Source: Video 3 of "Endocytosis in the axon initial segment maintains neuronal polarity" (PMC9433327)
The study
The authors use C. elegans neurons, mainly the PVD sensory neuron (one highly branched dendrite, one unbranched axon), together with cultured mouse, rat and human neurons. They ask how membrane proteins are kept in the axon or the dendrite, and what happens at the axon initial segment (AIS), the zone between the two. In PVD they define it as the stretch after the last dendritic branch and before the axon enters the ventral nerve cord.

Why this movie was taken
It is part of the description of endocytic machinery in the AIS. The clathrin light chain CLIC-1, a coat protein of clathrin-coated pits, is tagged with GFP at its own gene, switched on only in chosen cells by flippase (GFP-FLPon-CLIC-1). Live worms, normally mid-L4 hermaphrodites anaesthetised with levamisole, are filmed by spinning-disk confocal. Single panel, AIS of PVD (neuron taken from the text, not the caption), dendrite towards the top. Grey scale, apparently inverted, so darker means more GFP. Printed clock 0.0 to 47.6 s; scale bar 1 µm.

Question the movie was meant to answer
How does clathrin-labelled signal in the AIS behave over tens of seconds, in position and in intensity?

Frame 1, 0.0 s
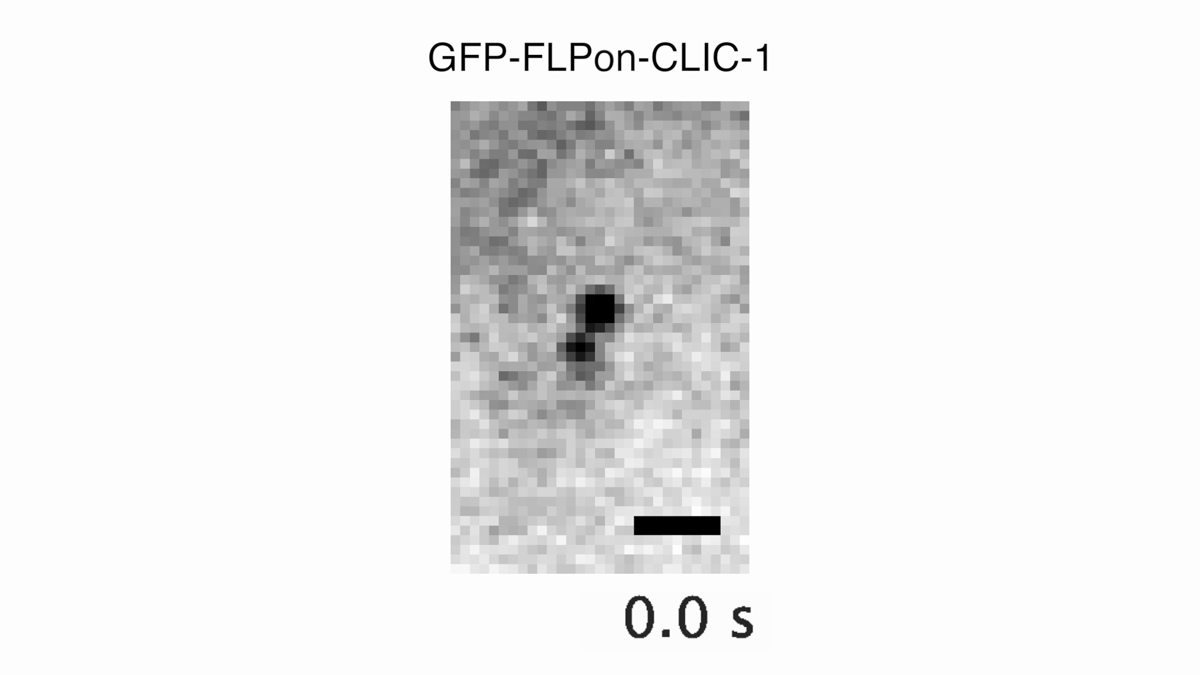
The AIS of PVD is a short, thin stretch of neurite between the dendrite and the axon, and here it holds clathrin concentrated in two neighbouring spots. Clathrin triskelia, built from heavy chains and light chains such as CLIC-1, assemble into a lattice on the membrane. At the plasma membrane, adaptors such as AP2 link this lattice to cargo proteins, the membrane curves into a pit, and dynamin cuts the vesicle free. The coat then falls apart, so in other cells a clathrin spot typically appears, brightens and vanishes over tens of seconds to a couple of minutes. Endocytosis here could remove membrane proteins straying between compartments, and the movie asks whether clathrin in this zone stays put, travels or turns over.

GFP is on CLIC-1 from its own gene, in selected cells only, so the signal should reflect near-native clathrin levels. The spot nearer the dendrite carries more CLIC-1; a weaker one lies about 0.5 µm toward the axon, with a faint extension beyond it. The rest of the neurite does not stand out from background, so unassembled clathrin is probably dilute. Each spot is near the resolution limit and could be one pit, a cluster of pits or a clathrin-coated endosome; one frame cannot tell.

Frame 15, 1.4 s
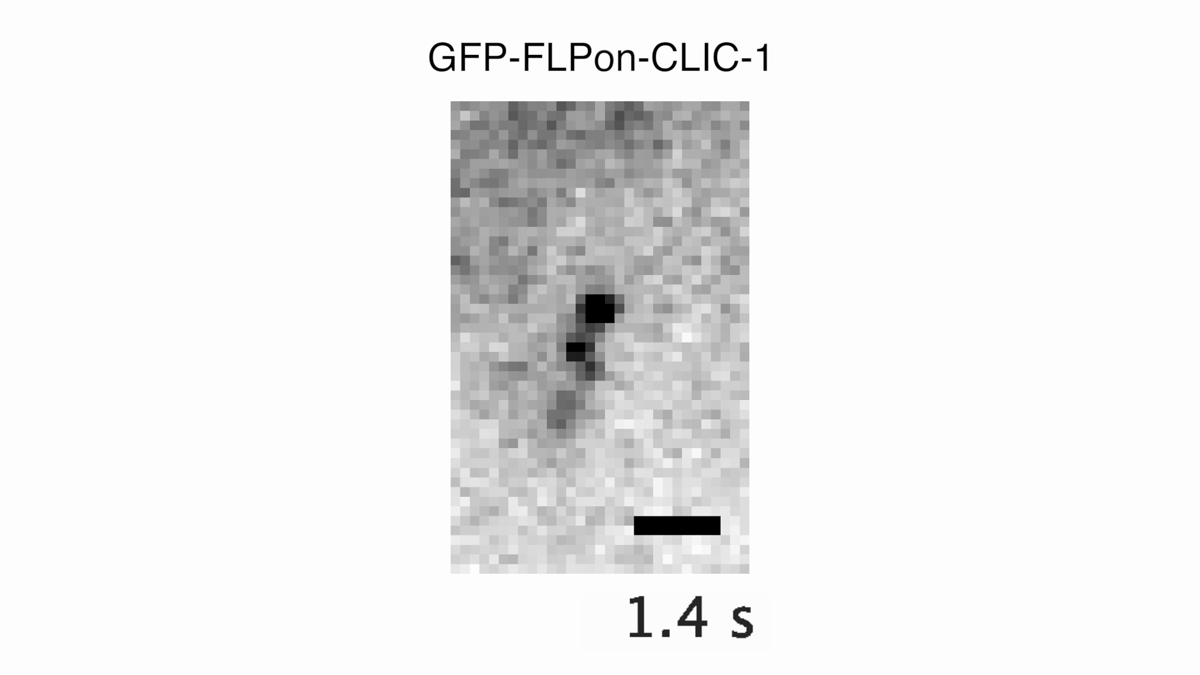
The two main clathrin assemblies in the AIS hold their places along the neurite, while a third, much weaker CLIC-1 signal becomes visible about 0.8 µm beyond the weaker spot, toward the axon. The stable pair suggests coats anchored at the plasma membrane or on a tethered endosome, though 1.4 s is only a small part of a typical coated-pit lifetime. The core of the strong spot is saturated, so modest gain or loss of clathrin there would not show.

The new signal could be a small clathrin-bearing carrier that left the neighbouring assembly. That would need roughly 0.4–0.6 µm/s, within the range of microtubule motors, but the short extension beside the weaker spot remains, so only part of the clathrin would have left. A hint of signal already lay near this place at 0.0 s, so local recruitment or a slight focus change is also possible. Its path in the next frames should help distinguish these.

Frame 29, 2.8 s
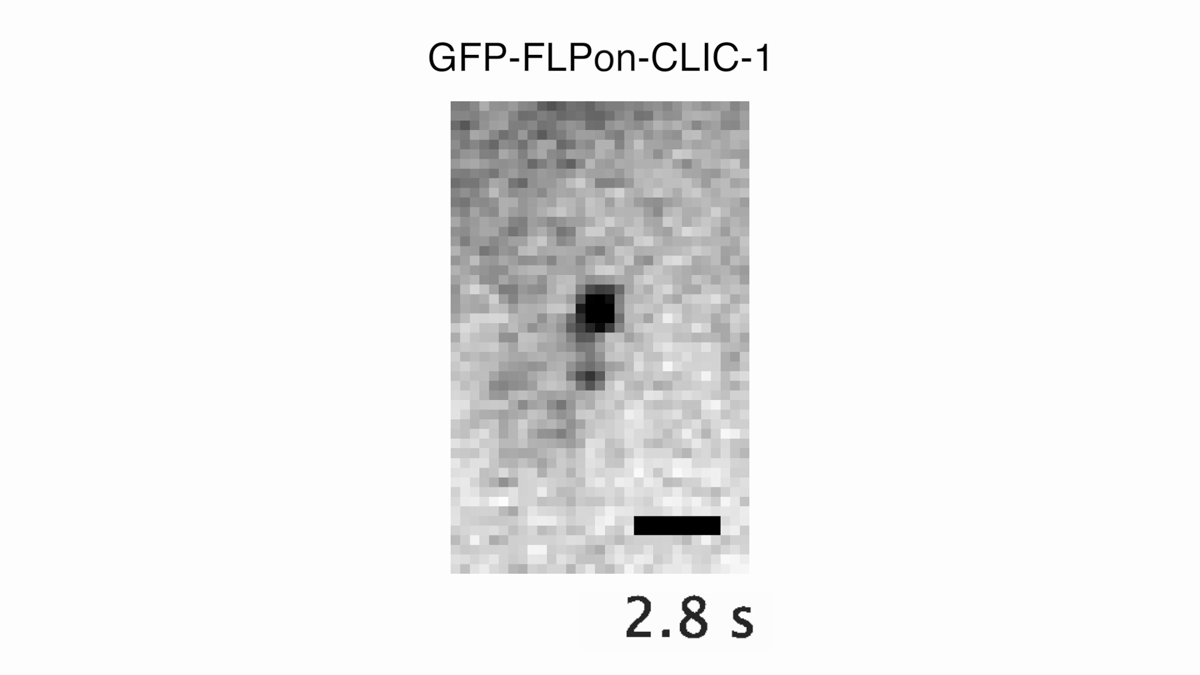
The clathrin in the AIS splits into a stable and a changeable part: the assembly nearer the dendrite stays put, while its weaker neighbour is lost from its place within 1.4 s. CLIC-1 remains as a faint spot about 0.8 µm from the strong one, close to where the short extension lay. Either the extension persisted while the neighbour vanished, or the neighbour shifted about 0.3 µm toward the axon.

The strong assembly now looks slightly broader, with a shoulder facing the lost spot, so the neighbour may have joined it, as a small clathrin-coated carrier meeting a larger endosome would. Saturation prevents testing whether its clathrin rose. Uncoating is also possible, although in other cells it usually takes several seconds; leaving the focal plane would be faster.

The third signal has almost faded, with no clear successor farther along, so steady transport toward the axon gains no support. The earlier note's "stable pair" now holds only for the strong assembly.

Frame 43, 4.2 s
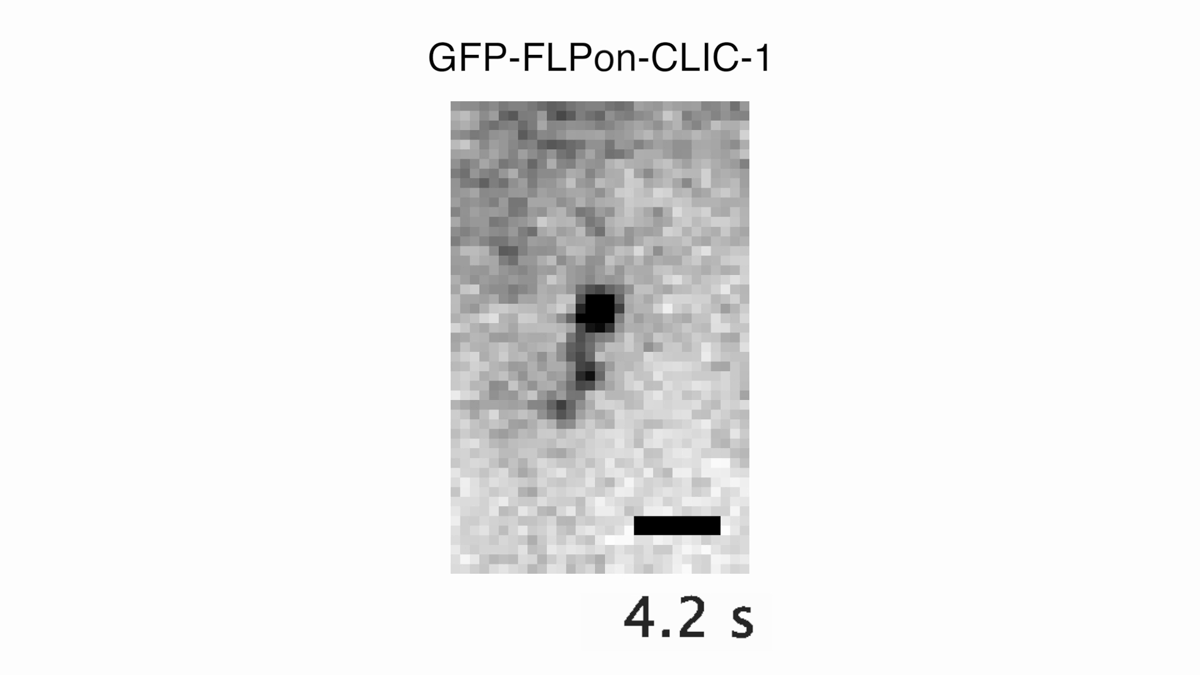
The clathrin toward the axon comes back along the AIS, while the strong assembly nearer the dendrite still holds its place. The faint CLIC-1 spot about 0.75 µm from the strong one keeps its position and gains signal. A weaker band now links the two, and a third spot reappears about 1.2 µm from the strong assembly, close to where it was at 1.4 s. Fading and returning at the same site fits clathrin at fixed places better than a carrier moving steadily down the axon.

All the weak signals rise together within 1.4 s, so a small focus shift bringing more of the neurite into the plane is a likely cause. Simultaneous recruitment at several pits is possible but less simple. The band could be small coated pits too close to resolve, a tubular endosome, or clathrin in transit.

The weaker neighbour called lost at 2.8 s may have only dimmed, since CLIC-1 again occupies its former place, so uncoating or merging loses support.

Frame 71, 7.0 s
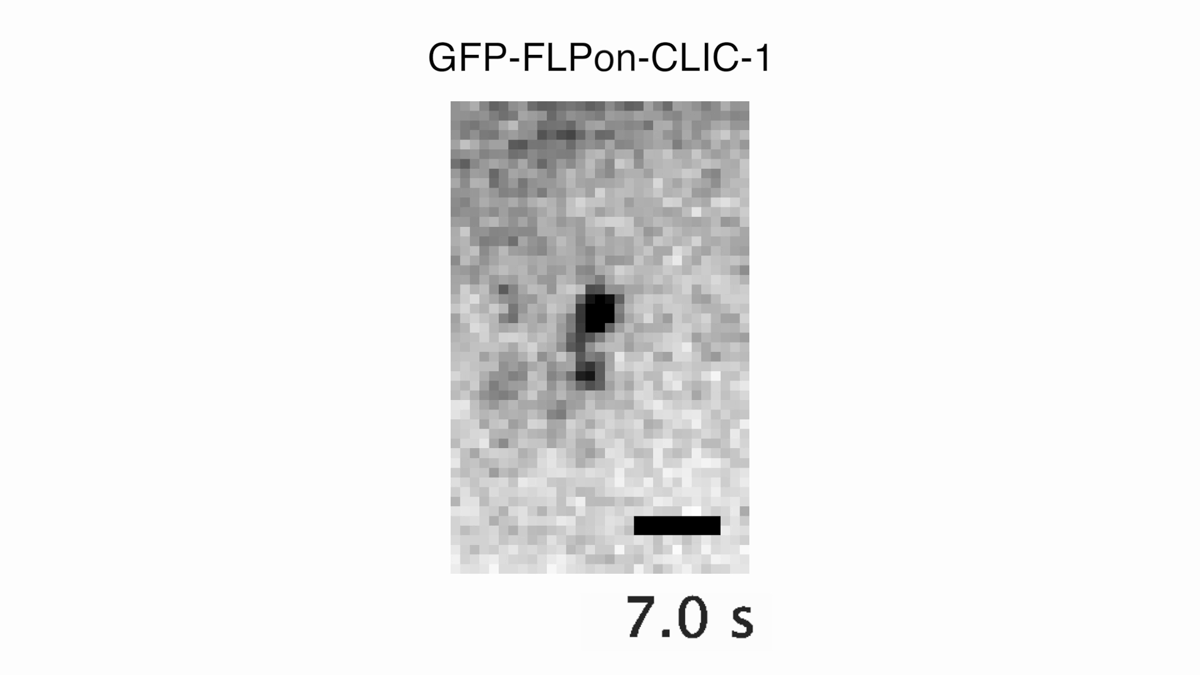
The AIS keeps two clathrin assemblies in place, while clathrin at the third site, toward the axon, drops again. The strong assembly and its partner about 0.7 µm away hold position with the weaker band still between them, so this partner has now stayed put for at least 4 s, as a coat anchored on the membrane or on a tethered endosome would.

The third spot has largely faded by 5.6 s and leaves only a trace near its old place, yet the partner and the band keep their CLIC-1 signal to within the noise. A shared loss of focus should have dimmed them all, so the earlier suggestion of a focus shift weakens, though a tilted neurite could still dim one end. Because the partner gains nothing measurable and no signal is caught travelling between the two, clathrin passing from the third site to the partner has no support. Local uncoating there, or a small carrier leaving the focal plane, would look the same. No complete cycle of coat assembly and loss has been established.

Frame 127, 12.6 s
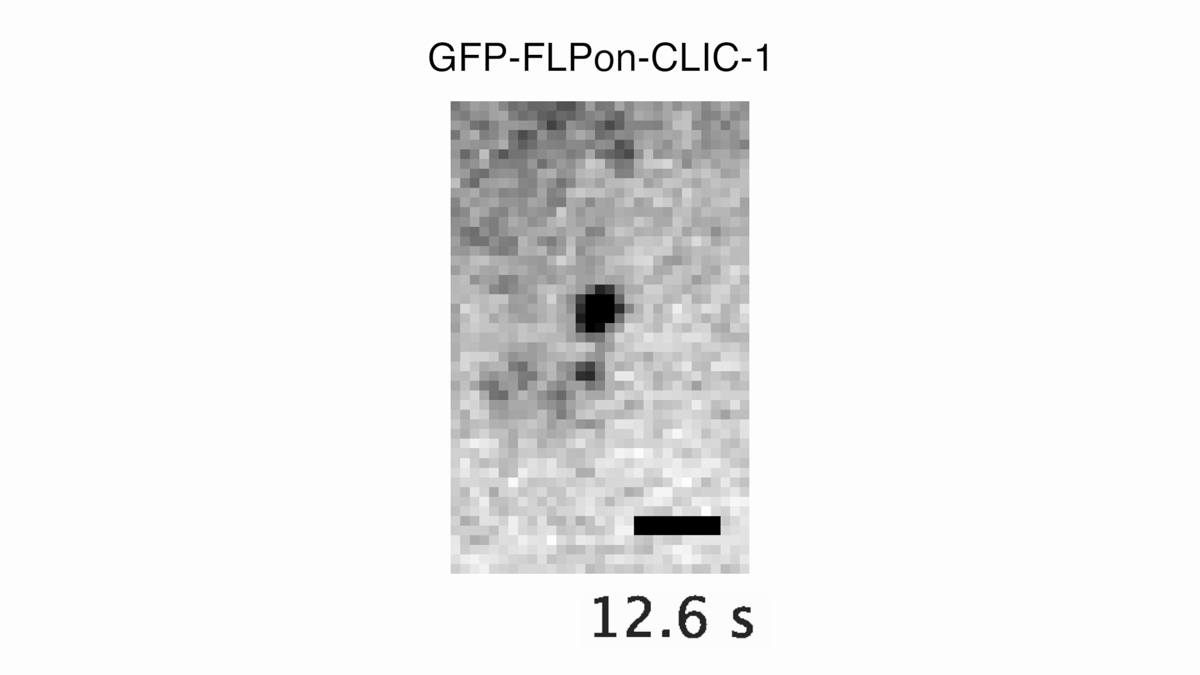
Clathrin in the AIS now separates into two distinct assemblies, and the smaller one begins to lose coat without moving. The weaker CLIC-1 band that joined them persists to 8.4 s and is gone by 9.8 s, while the partner is still strong. The partner then dims by 11.2 s and stays dim at 12.6 s, still about 0.7 µm from the strong assembly. Loss in place over a few seconds fits partial uncoating, or a vesicle that has budded and is shedding its coat, better than transport along the axon. A small focus drift could contribute, so this may not be the end of its life. The band could have uncoated or been drawn into either assembly; no movement is caught that decides this. The strong assembly persists, but its saturation would hide modest change, and the third site shows no clear recovery.

Toward the dendrite, a weak clathrin spot appears by 12.6 s on the neurite, about 1.8 µm from the strong assembly. A patch of signal at the dendrite end of the field at 11.2 s may be the same structure on its way in, as a small clathrin-bearing carrier would be, though a new small coat forming in place is also possible.

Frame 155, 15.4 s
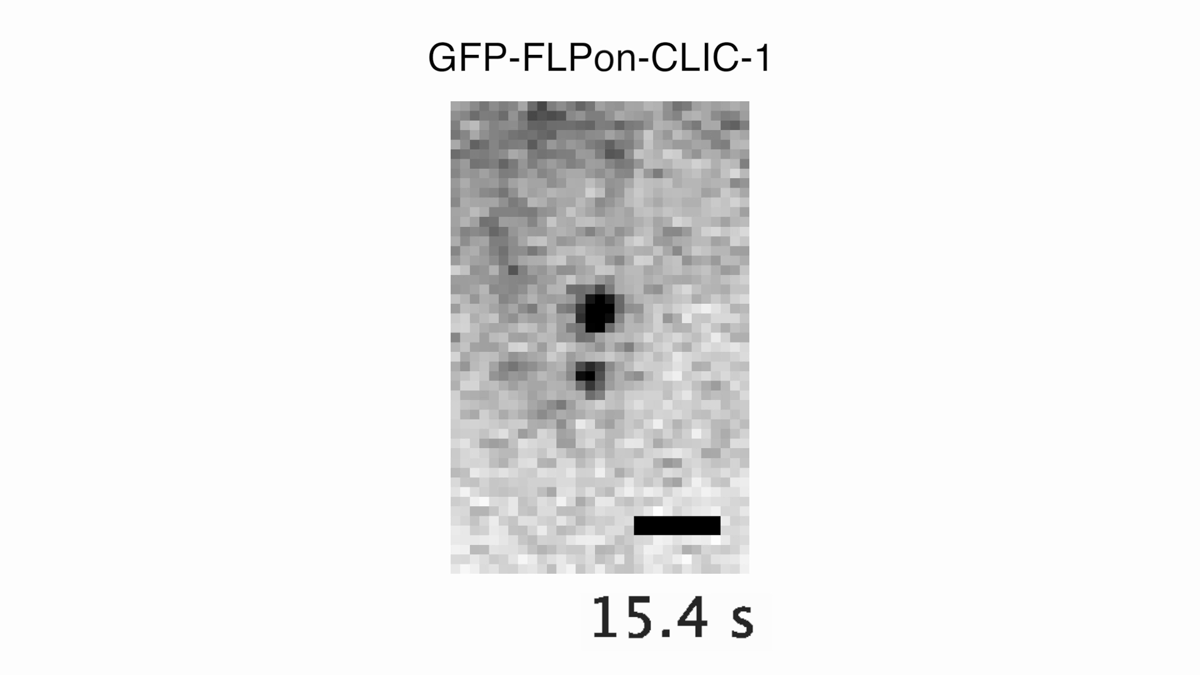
The smaller clathrin assembly regains coat at the same place in the AIS, so the dimming at 11.2–12.6 s was not the end of its life. Its CLIC-1 signal rises by 14.0 s and again by 15.4 s, still about 0.7 µm from the strong assembly. This weakens the earlier reading of a budded vesicle shedding its coat, since such a vesicle should not brighten again. A lasting site that exchanges clathrin with the cytosolic pool fits better, either a patch where pits form repeatedly or a tethered endosome. A new pit starting at the same spot, or a small focus change, could look similar.

The strong assembly stays in place, and its saturated core varies only within its earlier range. The linking band and the third site show no clear return, and no clathrin is seen passing between the two assemblies.

The weak clathrin spot on the dendrite side stays where it was, about 1.8 µm from the strong assembly, through 14.0 s and, fainter, at 15.4 s. If it arrived as a carrier it has halted; otherwise it is a small coat formed there. Either way the AIS holds more clathrin than the two main assemblies alone.

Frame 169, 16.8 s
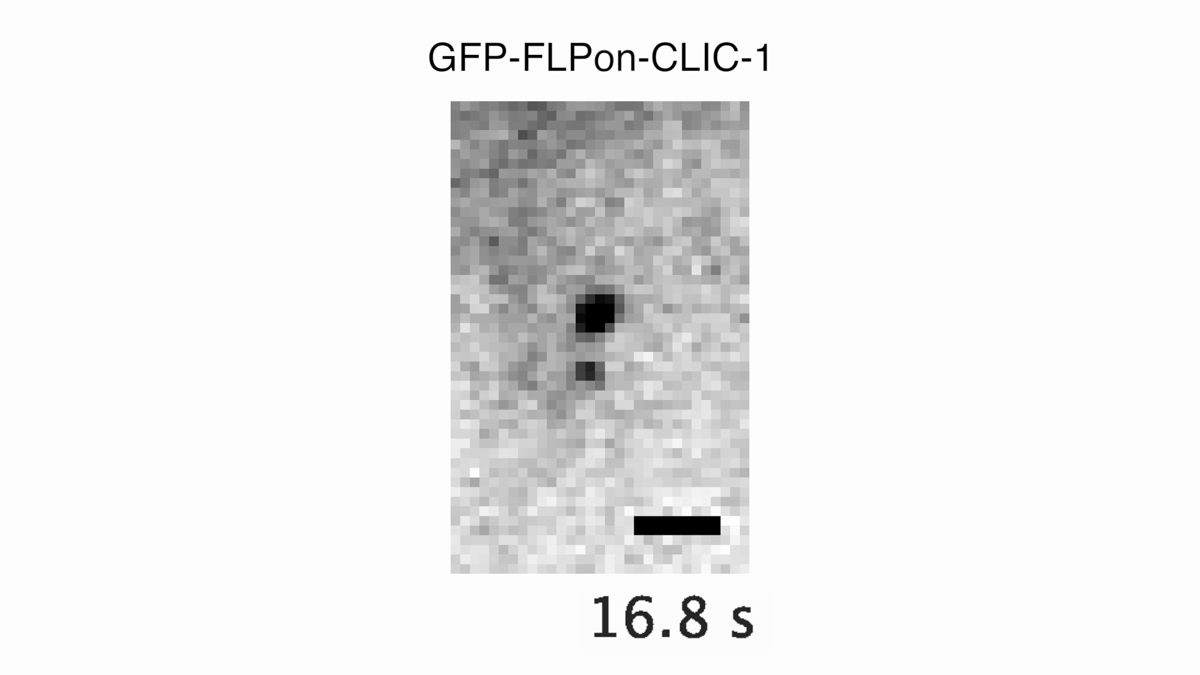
The smaller clathrin assembly in the AIS dims again without leaving its place, while the larger one, nearer the dendrite, holds steady. The partner's CLIC-1 signal loses its dark core and falls by about a quarter, but it stays about 0.7 µm from the strong assembly. The drop is larger than the noise in this movie, so the recorded signal really fluctuates, although a slight focus change could cause it as well as coat loss. In the dendrites of cultured rat neurons, clathrin in lasting structures is exchanged over minutes (PMC8813055), so a fall within one 1.4 s frame is too fast for ordinary exchange and is not by itself evidence of uncoating.

The strong assembly's saturated core stays within its usual range. No signal appears between the two assemblies, giving no support for clathrin transfer. What persists is position: both sites have stayed put for over 12 s, as anchored coats or tethered endosomes would. The weak spot on the dendrite side, by contrast, is gone, after a stay of only about 3 s; it may have uncoated, moved off, or left the focal plane.

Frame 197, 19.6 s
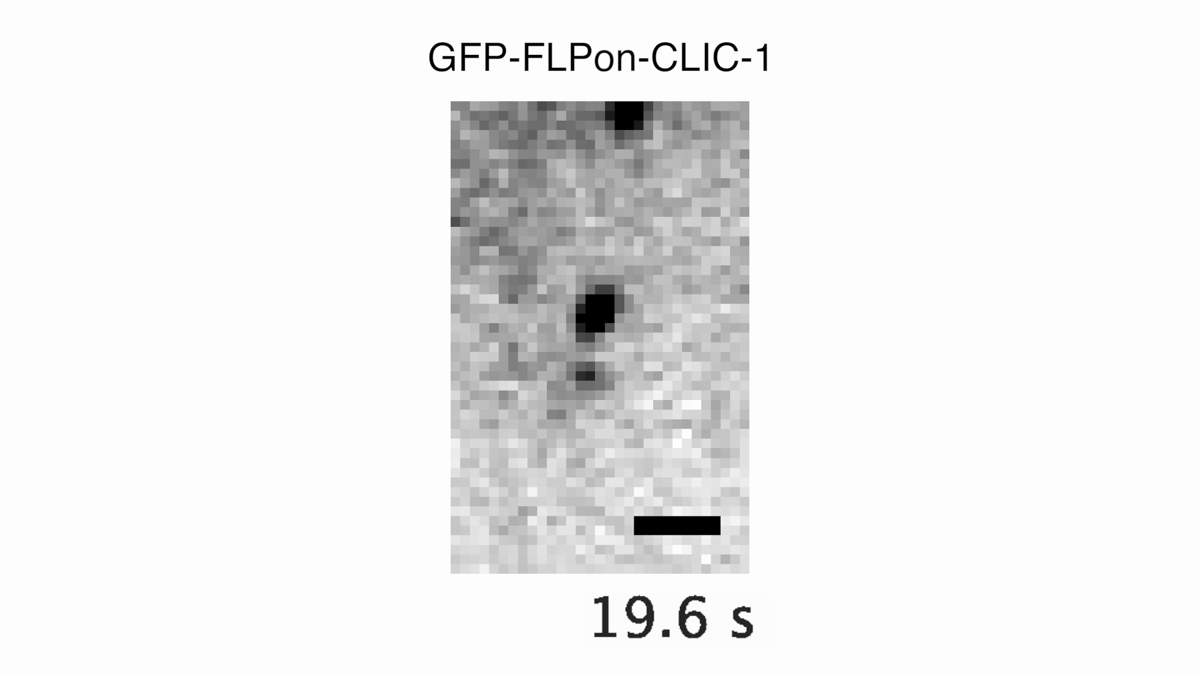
A large clathrin-bearing structure appears at the dendrite end of the imaged stretch, about 2.3 µm from the strong assembly. It was absent at 18.2 s, yet by 19.6 s its CLIC-1 signal is saturated. In other cells a coated pit usually takes many seconds to gather its clathrin, so this was probably already assembled, perhaps on an endosome or a cluster of vesicles carried in by a microtubule motor. It could have come along the neurite from the dendrite or from outside the focal plane. The field edge cuts it off, so its size and direction are unknown; the next frames should show whether it enters the AIS.

The two established assemblies hold their places, so a general sample shift is an unlikely cause. The smaller one only flickers, with a faint trace near the old third site. The AIS thus keeps persistent clathrin sites while another clathrin structure probably moves nearby.

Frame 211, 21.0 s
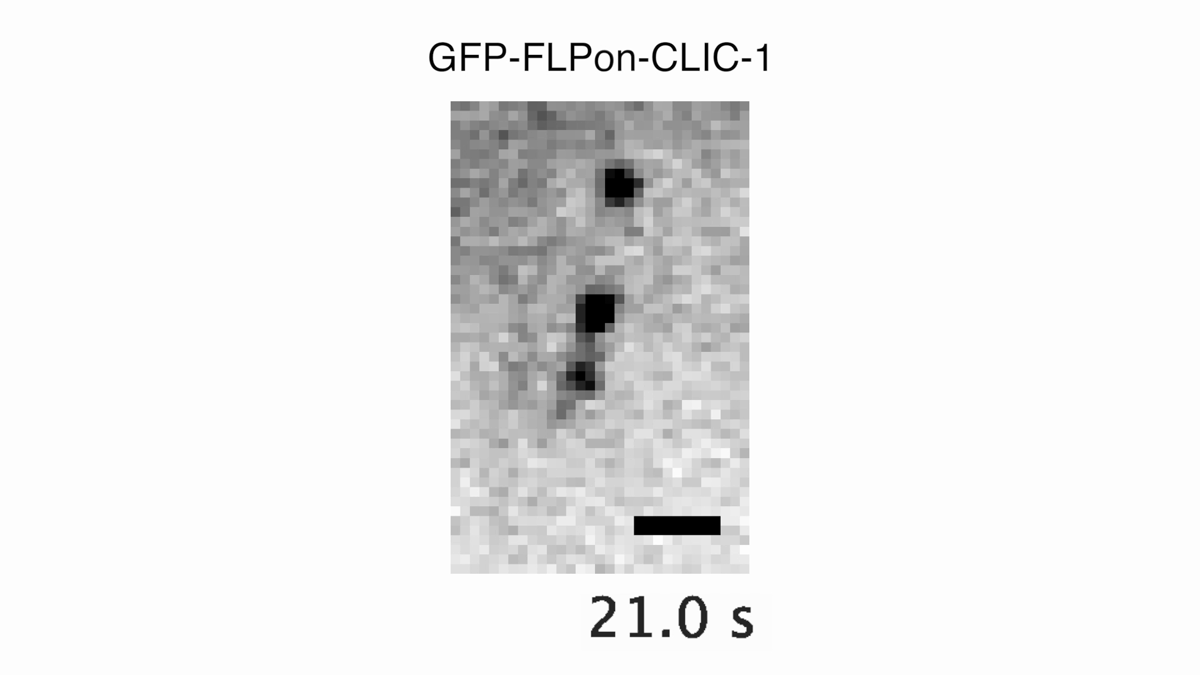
A compact clathrin-bearing structure moves into the AIS from the dendrite side, the first clear transport in this movie. The CLIC-1 spot cut off by the field edge at 19.6 s has left that place, and a similarly saturated spot now lies about 0.8 µm farther toward the axon and 1.5 µm from the strong assembly. This gives roughly 0.6 µm/s or a little more, within the range of microtubule motors. Microtubules in the PVD axon are uniformly plus-end out (PMC7904166), so a kinesin is a likely driver toward the axon. The authors' caption calls it a mobile transport vesicle. Its compact form and movement rule against a pit still attached to the plasma membrane; a coated or partly coated vesicle, an endosome carrying clathrin, or a cluster of vesicles would all fit.

The strong assembly stays put, so the two behaviours coexist. Its partner brightens in place, and the weak linking band and the extension toward the third site return. These sites therefore still fluctuate, and this gain cannot come from the newcomer, which has not reached them.

